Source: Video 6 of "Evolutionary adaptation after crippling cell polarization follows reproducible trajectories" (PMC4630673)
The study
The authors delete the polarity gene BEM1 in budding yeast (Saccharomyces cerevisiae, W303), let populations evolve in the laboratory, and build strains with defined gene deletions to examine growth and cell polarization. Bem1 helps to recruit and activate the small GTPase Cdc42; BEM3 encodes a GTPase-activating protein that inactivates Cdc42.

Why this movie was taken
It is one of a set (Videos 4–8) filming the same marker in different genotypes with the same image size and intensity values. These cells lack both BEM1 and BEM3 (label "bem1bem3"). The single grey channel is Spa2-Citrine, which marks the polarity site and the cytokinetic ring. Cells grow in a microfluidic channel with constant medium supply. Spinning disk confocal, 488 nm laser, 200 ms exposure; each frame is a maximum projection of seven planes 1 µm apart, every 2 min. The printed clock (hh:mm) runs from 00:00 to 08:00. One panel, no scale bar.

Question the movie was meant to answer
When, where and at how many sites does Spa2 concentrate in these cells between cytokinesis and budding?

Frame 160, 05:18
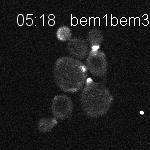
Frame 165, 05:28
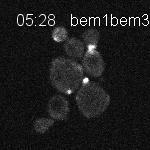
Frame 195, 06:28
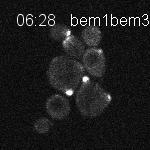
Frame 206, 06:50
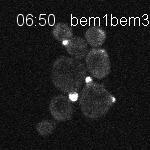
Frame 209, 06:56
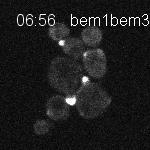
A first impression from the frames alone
A losing polarity site leaves a lasting pointed cell outline to which Spa2 repeatedly returns. Seen: the cell becomes bluntly pointed where a rival focus forms near 05:00. The point is still visible at the end, and Spa2 flashes there again at 06:28, 06:50 and 07:32. No bud or neck forms there. Inference: intermittent Spa2 may direct enough secretion to deform the wall without building a bud neck, and the point may in turn favour new clusters through curvature or local wall material. Such shape memory would explain recurrence without a classical landmark.

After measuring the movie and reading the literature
Some failed bud sites leave lasting bumps
In one movie of a yeast mutant with weak polarity control, two of four measured growth-marker sites that made no bud (one in each of two cells) left a bump that stayed after the marker had gone.

What cannot be tested comes first. This movie has one channel. Secretion, wall material, septins and pressure from an unlabelled object were not imaged, and only two cells in one movie were measured in detail.

The observation stands. Spa2 in the lower cell pulses at the bottom pole (frames 1-93), wanders weakly (111-137), then flashes at one flank position, always between -10 and +15 degrees: four strong visits and two weaker ones. The cell becomes pointed there. A bright spot on a round synthetic cell fakes 2.0-2.7 pixels of bump, so the point seen by eye at 05:00 is largely glare. Using frames with the flank dark, tip height is -0.31 pixels before Spa2 comes and 2.77 in the last, clean window; dark-frame averages show it. Intermediate gaps may carry a little residual glare. A slow rise preceded the first strong visit, while weak wandering Spa2 was present. The last two visits added no clear height.

Does it repeat? The round mother has a site at its upper left, occupied at frames 84-137 without budding, whose outline goes from -0.96 to 1.0-1.7 pixels with Spa2 mostly off. But the lower cell's bottom site, active for 93 frames, relaxes in curvature from 0.138 to about 0.09-0.10, and a brief focus near -50 degrees left nothing. The count is therefore two of four sites. A two-pointed cell in Video 7 was seen by eye only.

The idea that shape recalls Spa2 fares worse. Strong lasting return occurred at one of three curved former sites. The flank was chosen while the bottom was more curved, and at its sharpest it was dark. A faint leftover cluster or cortical mark explains the fixed angle at least as well. Competition with the mother-side focus fits the early bottom pulses (r about -0.7) but not the flank (r=-0.20, p=0.52, weak test).

The best reading, at about 70%, is that a polarity site that makes no bud can still expand the outline locally, sometimes lastingly. That Spa2-directed secretion does this is inference. It fits the nearest opened paper, where losing clusters in cells with BEM1 carry Spa2 and Sec4 but no septins; the lasting bump is what is left as new.

The source paper reports unproductive and competing spots. Its Figure 4A appears to print this pointed cell, and its cartoon keeps the waiting cell round. The passages I retrieved do not discuss bumps. Wall-polarity feedback is modelled for mating projections. I rate this a modest new case of a known kind.

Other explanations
R1. Shape or curvature calls Spa2 back: about 12%. For: tight return at the flank. Against: lasting strong return to a curved former site in 1 of 3 (flank yes; bottom not after frame 93; mother not for about 95 frames, then weak at 232-241). The flank site was chosen when the bottom was more curved (0.085 against 0.105), and the flank is dark when sharpest (0.168). Curvature was not tested against chance across cells.
R2. A fixed cortical mark or a cluster too faint to see explains return to one angle: about 60% for the recurrence part. For: fixed angle within the first strong visit; earlier pulses at -100 to -110 deg. Against: no marker imaged.
R3. Competition with the mother-side focus sets the timing. Bottom site: anticorrelated, r=-0.68 to -0.71. Flank: not supported, r=-0.20; 778 on, 768 off, p=0.52; weak test because the mother-side signal is near saturation.
R4. Glare: explains 2.0-2.7 px in ON frames; cannot explain 2.77 px in the dark final window.
R5. Device wall or unlabelled neighbour: about 5-10%. The point faces empty dark space; no bright field, so not excluded.
R6. Drift, focus, rotation: about 3%; shoulders are measured in the same frame.
R7. Slow bud emergence cut off by the movie end: about 15%; the flank is dark at the end but a later bud is possible.

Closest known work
Nearest opened: PMC4728132 (passages). Same: losing clusters carry Spa2 and Sec4, no septins, and vanish. Differs: cells with BEM1, and no lasting outline change in the passages read. Left as new: an outline bump at 2 of 4 sites that outlasts Spa2.
PMC7872284 (opened, passages): model in which wall feedback can hold polarity at a mating projection tip. Differs: pheromone, theory.
PMC10569529 (opened, only references returned; abstract): polarity site relocation in mating.
PMC5790295 (abstract): wall feedback in mating projections.
PMC11259211 (abstract): Cdc42 cycling at fixed fission yeast ends.

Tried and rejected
Circle-fit tracking failed, replaced by template registration. ON-frame outlines rejected after the synthetic-spot control. Periodicity: none; autocorrelation near 0 by 6 frames. Flank against mother-side alternation: none, weak test. General persistence of bumps: rejected, 2 of 4. Curvature as sufficient cause of return: rejected, 1 of 3. Video 5 right cell: no discrete visit to link to shape. Seven literature searches found no direct report.

